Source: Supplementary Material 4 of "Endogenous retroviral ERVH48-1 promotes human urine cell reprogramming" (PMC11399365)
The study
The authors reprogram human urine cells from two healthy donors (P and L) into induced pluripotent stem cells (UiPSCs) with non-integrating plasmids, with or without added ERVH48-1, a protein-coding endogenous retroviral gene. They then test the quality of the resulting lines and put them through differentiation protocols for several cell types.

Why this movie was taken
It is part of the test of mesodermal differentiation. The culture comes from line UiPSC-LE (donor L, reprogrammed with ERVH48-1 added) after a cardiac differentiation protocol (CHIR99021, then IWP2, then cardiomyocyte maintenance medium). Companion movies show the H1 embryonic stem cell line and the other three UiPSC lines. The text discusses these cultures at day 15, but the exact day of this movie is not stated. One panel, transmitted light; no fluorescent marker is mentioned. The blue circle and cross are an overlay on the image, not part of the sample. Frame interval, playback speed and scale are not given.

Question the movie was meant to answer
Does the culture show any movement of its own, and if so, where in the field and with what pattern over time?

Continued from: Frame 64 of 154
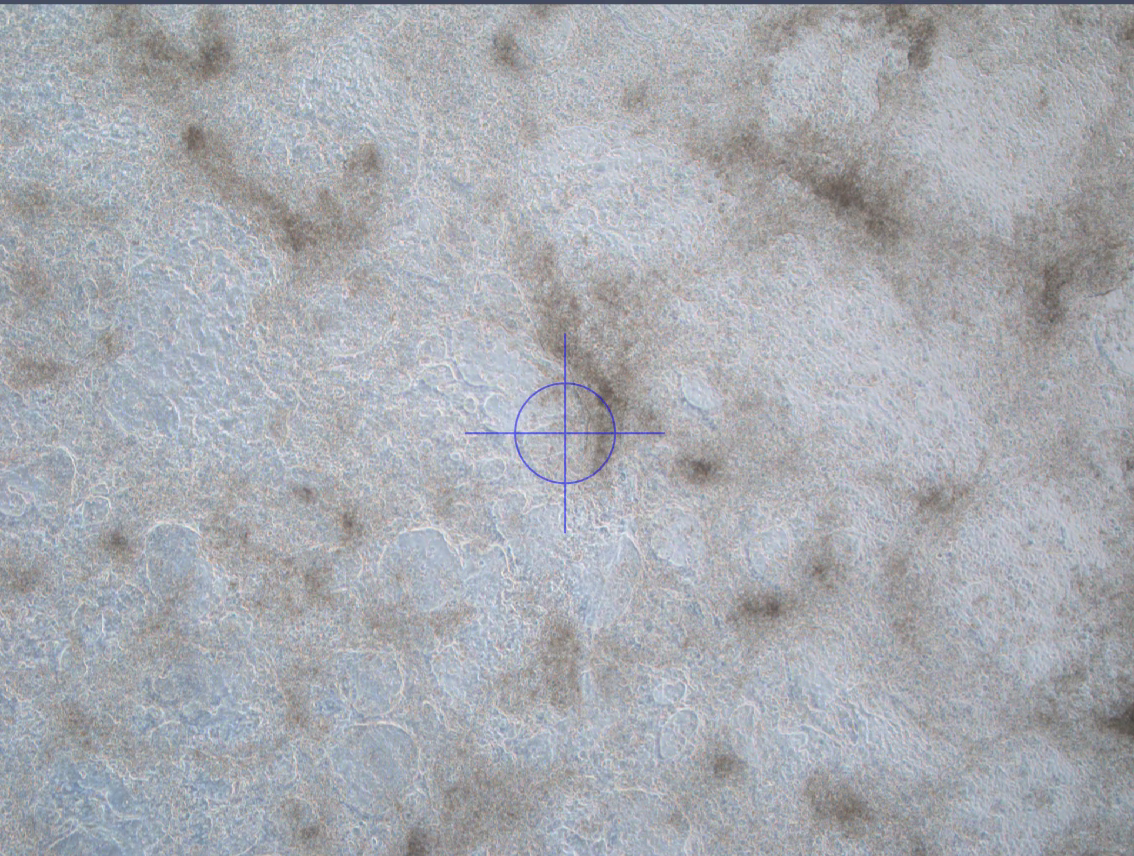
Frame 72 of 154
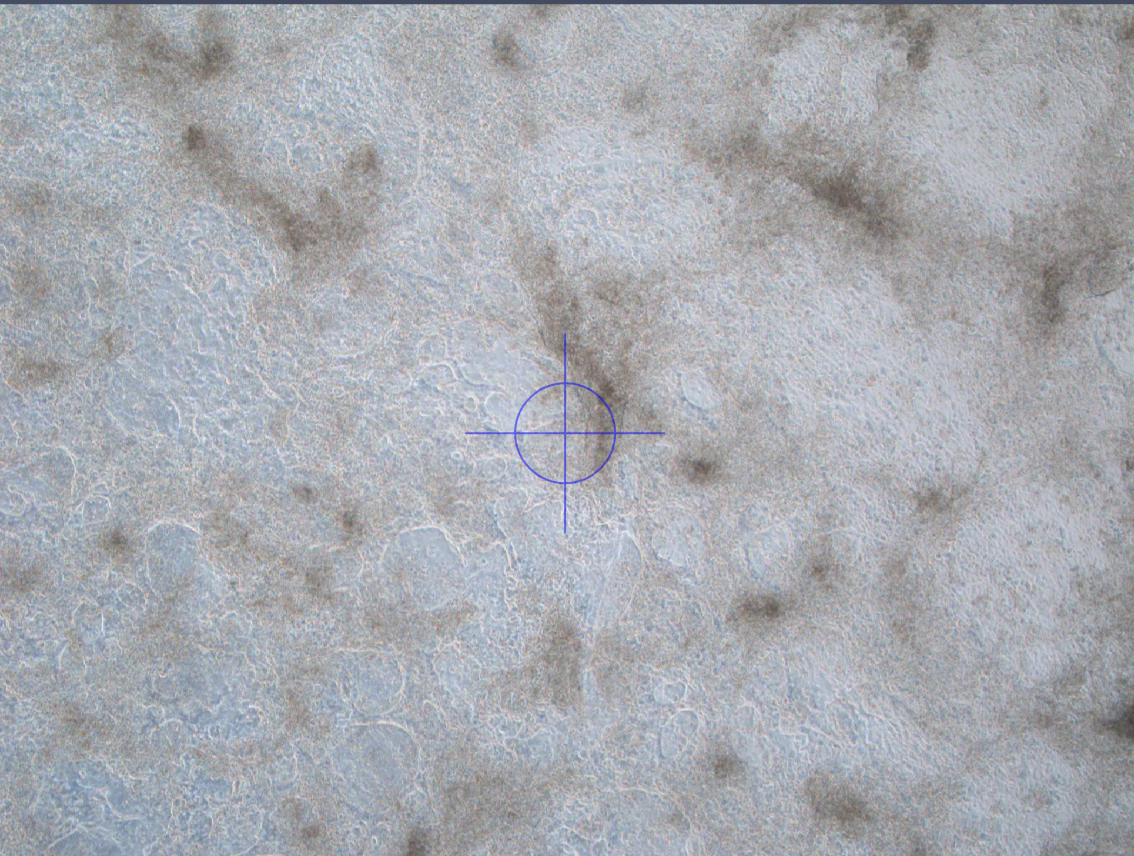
The third beat peaks and relaxes. The tissue below the cross stays pulled toward the dark patch until about frame 68, then slides back, half-way by frame 71. The central ridge and the small clump follow, and the pale oval comes last. The outer clump also starts back. The upper-right ridge swings toward the central ridge by frame 72, as in the two earlier relaxations, although the tissue beyond it was pulled only weakly this time and is now easing back slowly.

The central cells thus complete a normal cycle of shortening and lengthening as calcium is cleared. The inward swing of the upper-right ridge is nearly as large as before even though the pull beyond it was weak, so recoil from that pull cannot be the whole explanation. Tension coming from the central side, carried through the tissue between the ridges, fits better; shortening of the ridge's own cells would fit too.

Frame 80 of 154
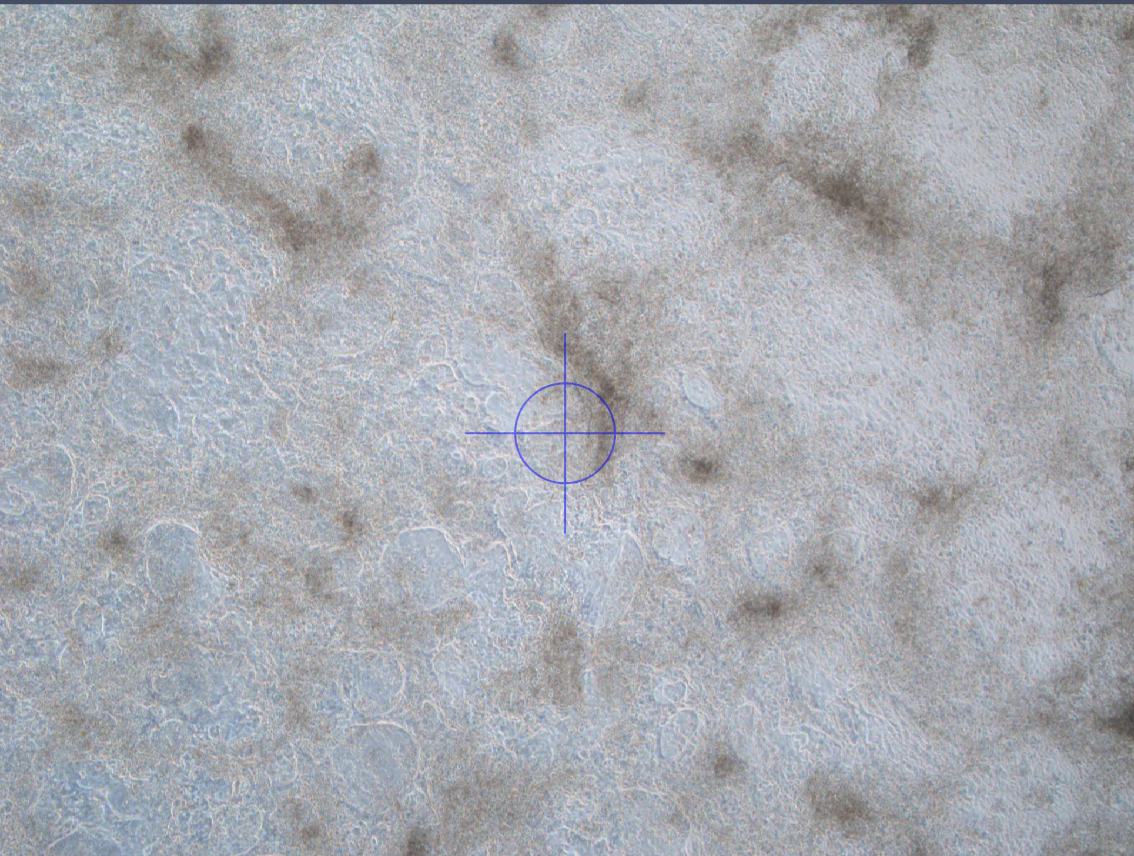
The centre of the sheet comes to rest while the upper-right side begins to move early. By frames 76–80 the tissue around the cross, the small clump and the pale oval are back in their resting positions. The tissue beyond the upper-right ridge never fully settles after the weak third beat. From about frame 75 it moves outward again, slowly, and by frame 80 it is about half-way to the displacement of a full contraction, while the centre remains still.

The two regions have partly come out of step. A slow ramp on one side only could be a group of cardiomyocytes there, or just outside the field, firing early or contracting gradually after the incomplete beat, with too little coupling to excite the centre at once. Failure of those cells to relax fully, as when calcium is cleared slowly, would add to this. Passive stretching from beyond the field is also possible, and transmitted light cannot separate electrical timing from mechanical pull.

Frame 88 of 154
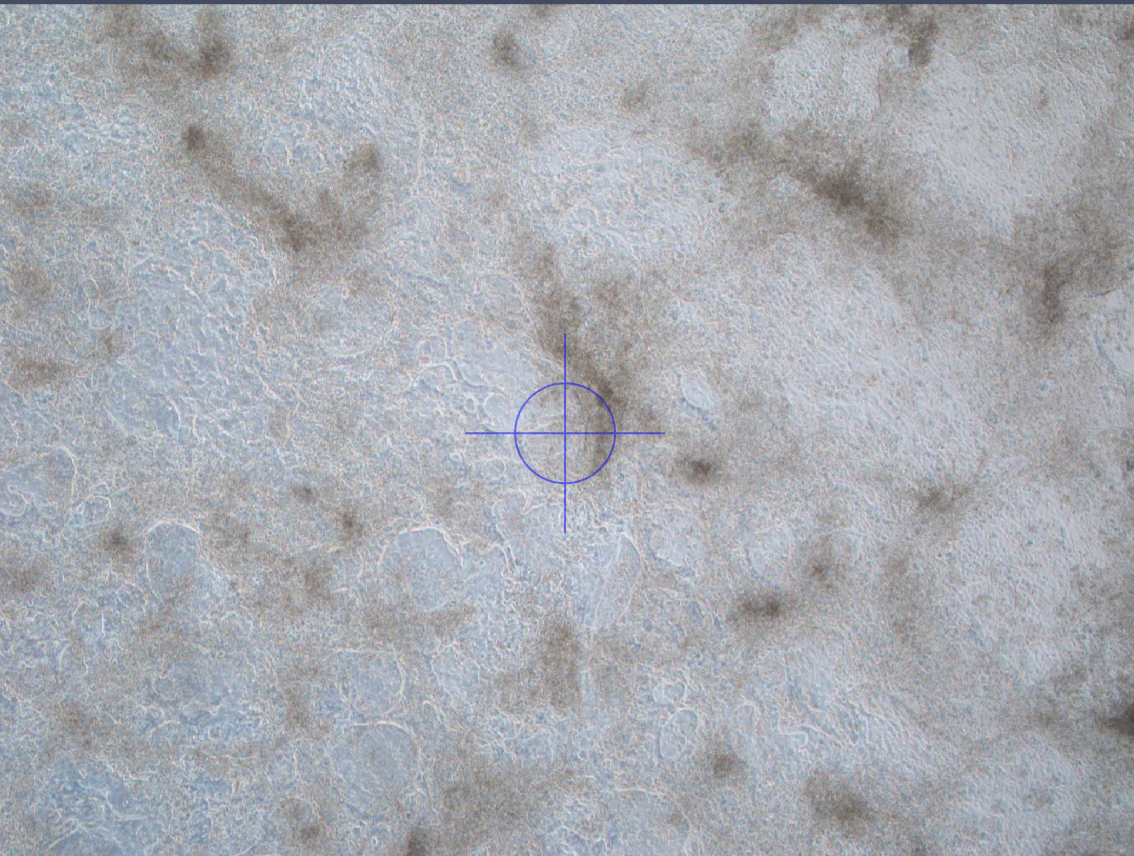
The sheet contracts a fourth time, at full strength in both regions. The tissue beyond the upper-right ridge continues the outward movement it began near frame 75 and is close to its full displacement by frame 88. The centre then joins abruptly: at about frame 87 the tissue below the cross jumps toward the dark patch, about 25 frames after the third beat, taking the central ridge, the pale oval and the small clump with it. The rounded borders across the cross shift slightly, two or three frames before the jump.

The centre keeps almost the same spacing as before in spite of the early start on the other side, so the upper-right cells did not reset its rhythm in any obvious way. That would fit a stable pacemaker-like group driving the central tissue, with weaker coupling to the upper-right region. The slow ramp there against the sharp jump in the centre suggests less synchronous shortening among its cells, though tissue stiffness could also slow the movement.

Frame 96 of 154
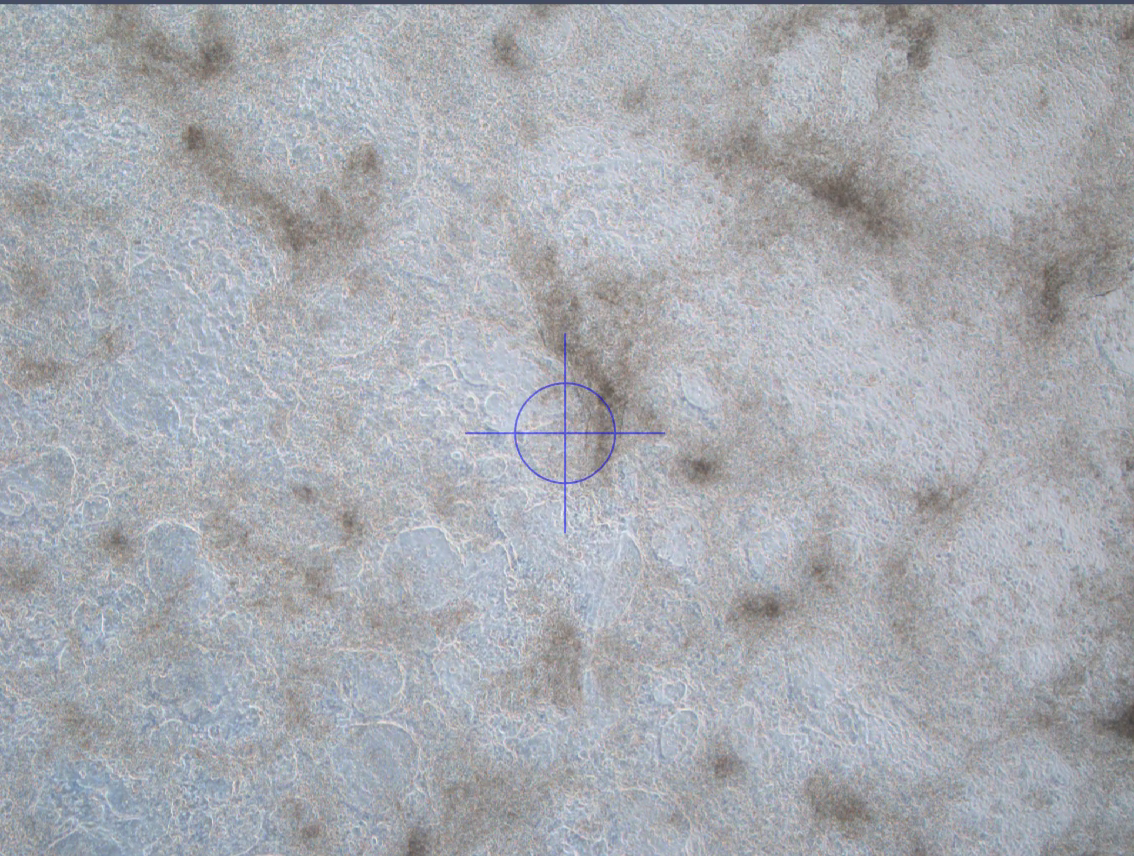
The fourth beat peaks and relaxes. The tissue below the cross holds its contracted position through about frame 91 and is half-way back by frame 95; the central ridge and the small clump follow within a frame or two, and the pale oval is still displaced at frame 96. The tissue beyond the upper-right ridge also lets go. The upper-right ridge swings toward the central ridge by about frame 95, its usual late inward movement.

Both regions now relax at nearly the same time, although they had started to contract separately. Cardiomyocytes are probably clearing calcium and lengthening, with attached cells springing back. Release that is more nearly simultaneous than onset could mean that the central beat excited the upper-right cells as well. It could also mean that the tissue on both sides is simply pulled back by the same stretched sheet between them.

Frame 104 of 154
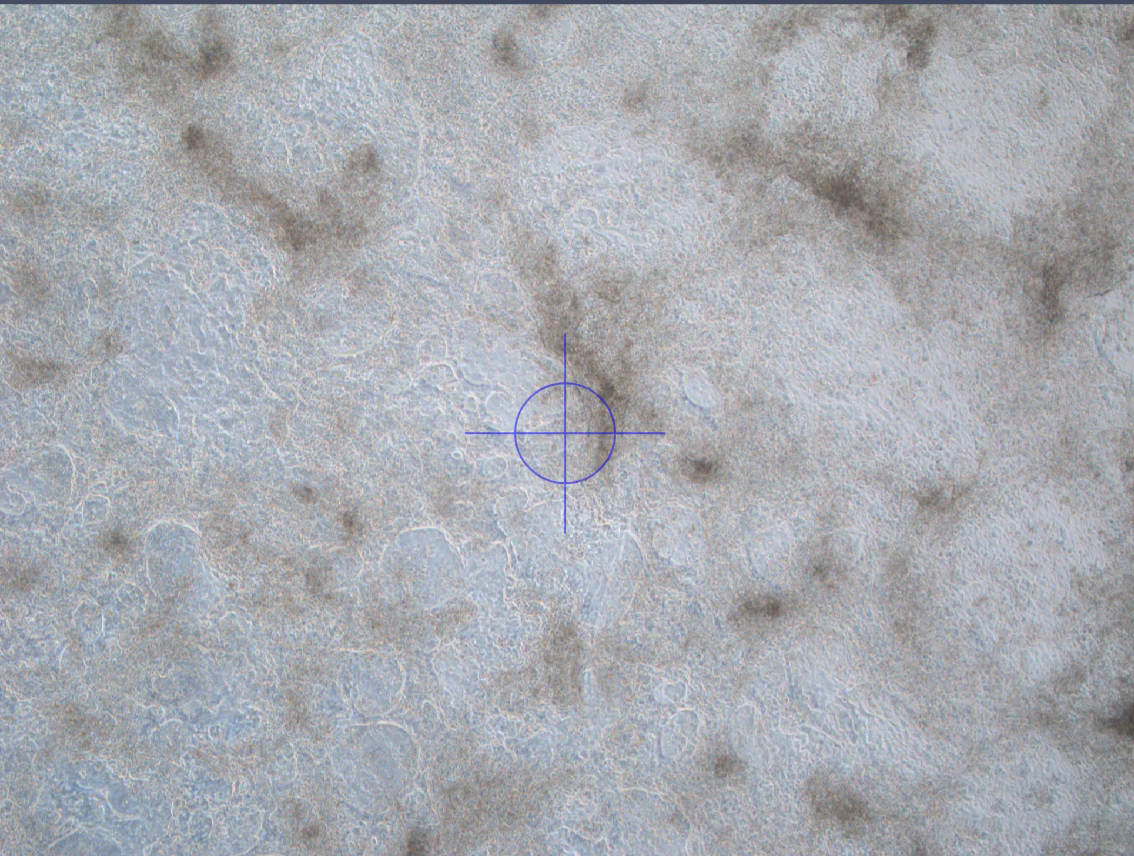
The centre of the sheet comes to rest again after the fourth beat. The pale oval and the small clump slide back into place by about frame 102, and the tissue around the cross is still by frame 104. The tissue beyond the upper-right ridge returns most of the way but not fully, then starts moving outward again from about frame 102, ahead of the centre.

The central cardiomyocytes have relaxed and are probably recovering toward the next depolarisation. The upper-right region keeps a small residual displacement, as it did after the third beat, and again leads. Incomplete relaxation there would follow if its cells had not cleared their calcium before the next excitation, or if neighbouring contractile cells beyond the field were out of step. The early movement is less extreme than near frame 80, so the two regions may be coming back into step.

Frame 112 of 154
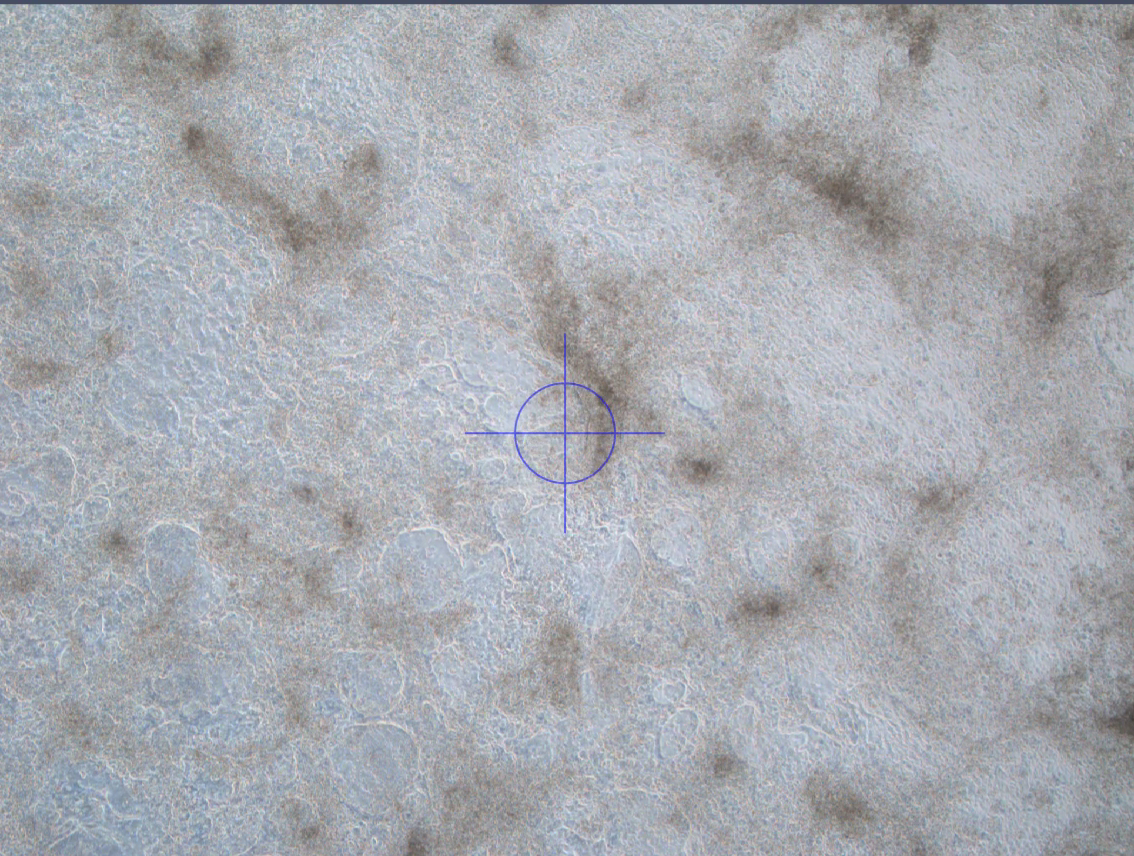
The sheet contracts a fifth time. The tissue beyond the upper-right ridge continues its outward movement and passes half-way near frame 106. The tissue below the cross jumps toward the dark patch near frame 111, about 24 frames after the fourth beat, carrying the central ridge, the pale oval and the small clump. The rounded borders across the cross again make a small shift just before it. By frame 112 both main regions are close to full displacement.

Five contractions at nearly even spacing, each with the same map of movement in the centre, show an established rhythm of spontaneous beating. A pacemaker-like group of immature cardiomyocytes probably sets it, depolarising without outside stimulation and passing excitation on through gap junctions. The upper-right region still leads by about five frames, more than in the first two beats but less than in the fourth, so its coupling or local timing varies from beat to beat.

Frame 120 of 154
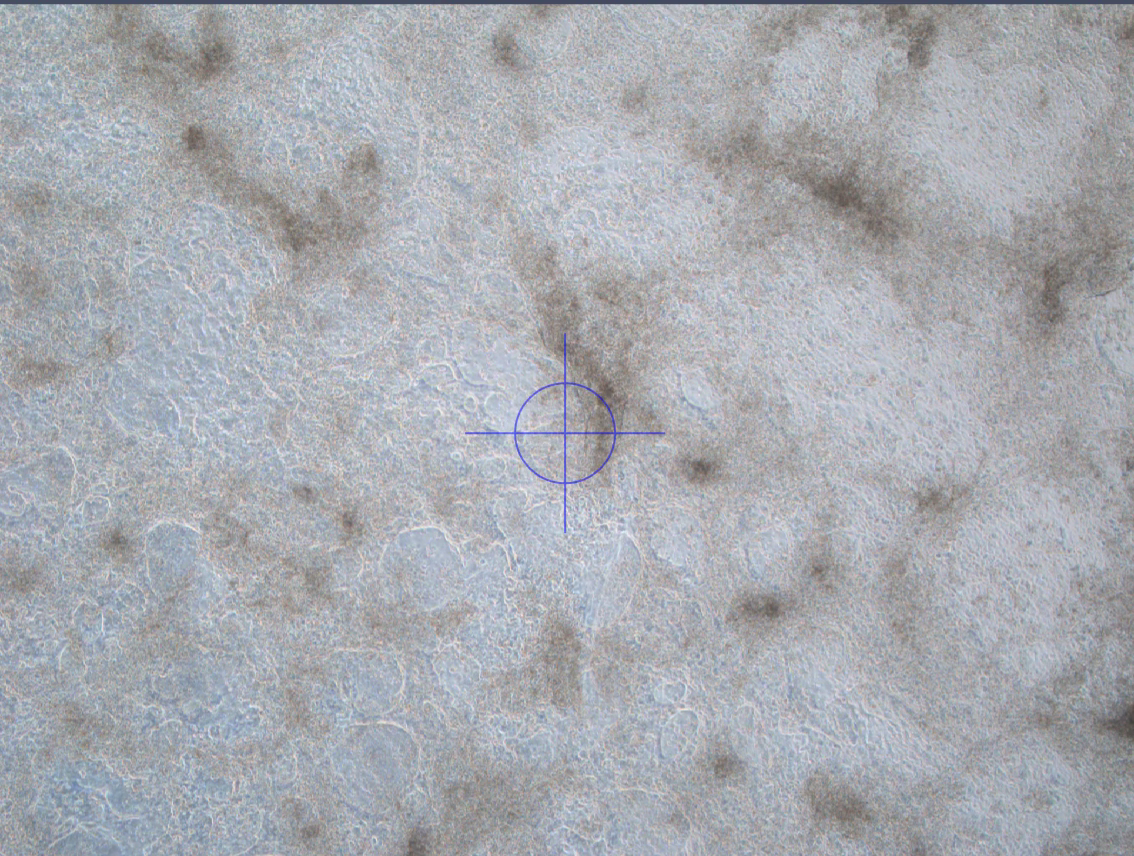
The fifth beat is held briefly and then relaxes. The tissue below the cross stays at full displacement until about frame 117 and is half-way back at frame 120, with the central ridge and the small clump about the same and the pale oval still mostly displaced. The tissue beyond the upper-right ridge started back a little sooner. The upper-right ridge swings toward the central ridge by frame 120.

Cardiomyocytes around the dark patch and cross are probably part-way through lengthening, as calcium is cleared and cross-bridges detach. The pale oval lags, as in each earlier beat. That is expected if it is non-contracting tissue carried at a distance through soft neighbours. The inward movement of the upper-right ridge comes during relaxation of the rest of the sheet, so it is more likely recoil and late drag than an independent pull, but slow shortening of its own cells would look alike.

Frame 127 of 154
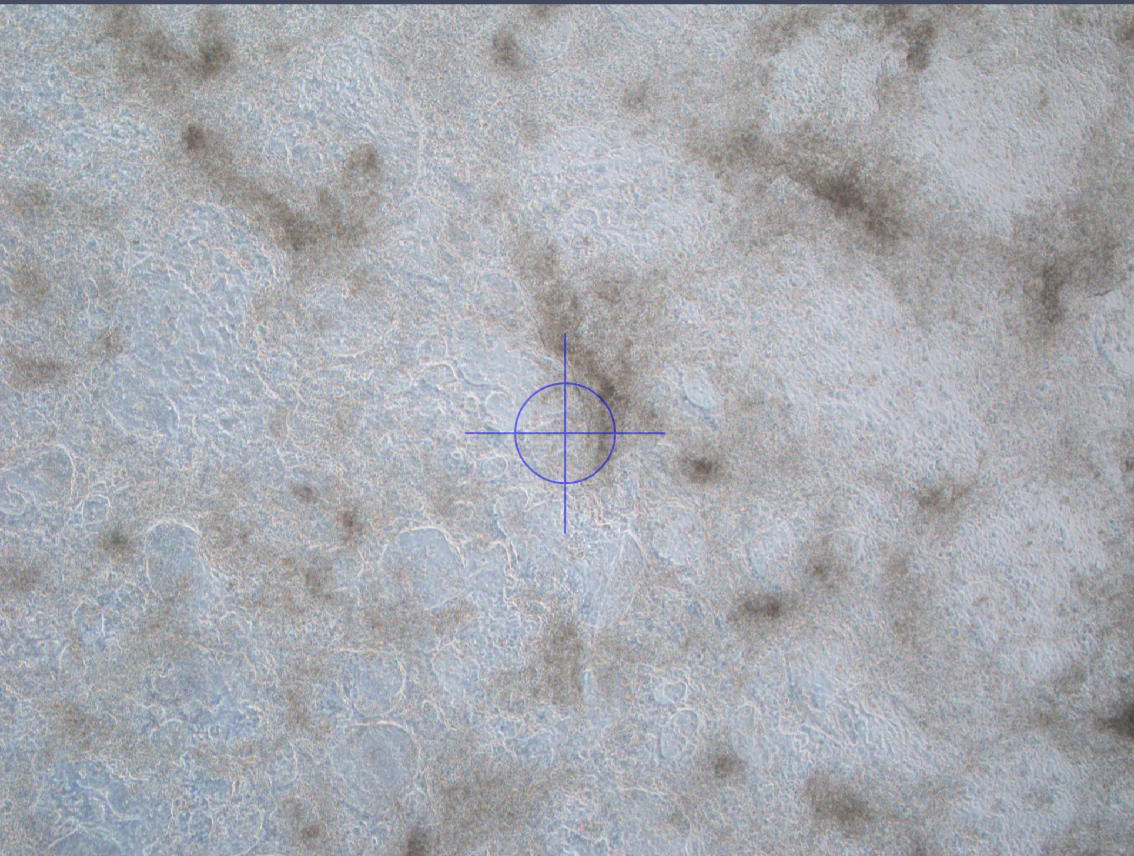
The whole sheet relaxes fully after the fifth beat. By frame 127 the tissue around the cross, the small clump, the pale oval and the outer clump have returned to the positions they hold at rest. The tissue beyond the upper-right ridge also settles completely, which it had not done after the third and fourth beats, and the ridge itself has moved back away from the central ridge.

Both regions are now at rest together, so their timing seems to have realigned. Cardiomyocytes on the upper-right side probably cleared their calcium in time here, and all contractile cells can start the next beat from a relaxed state. The return of every structure to the same place after five contractions shows that the sheet stretches elastically, without cells sliding past one another or tearing free.

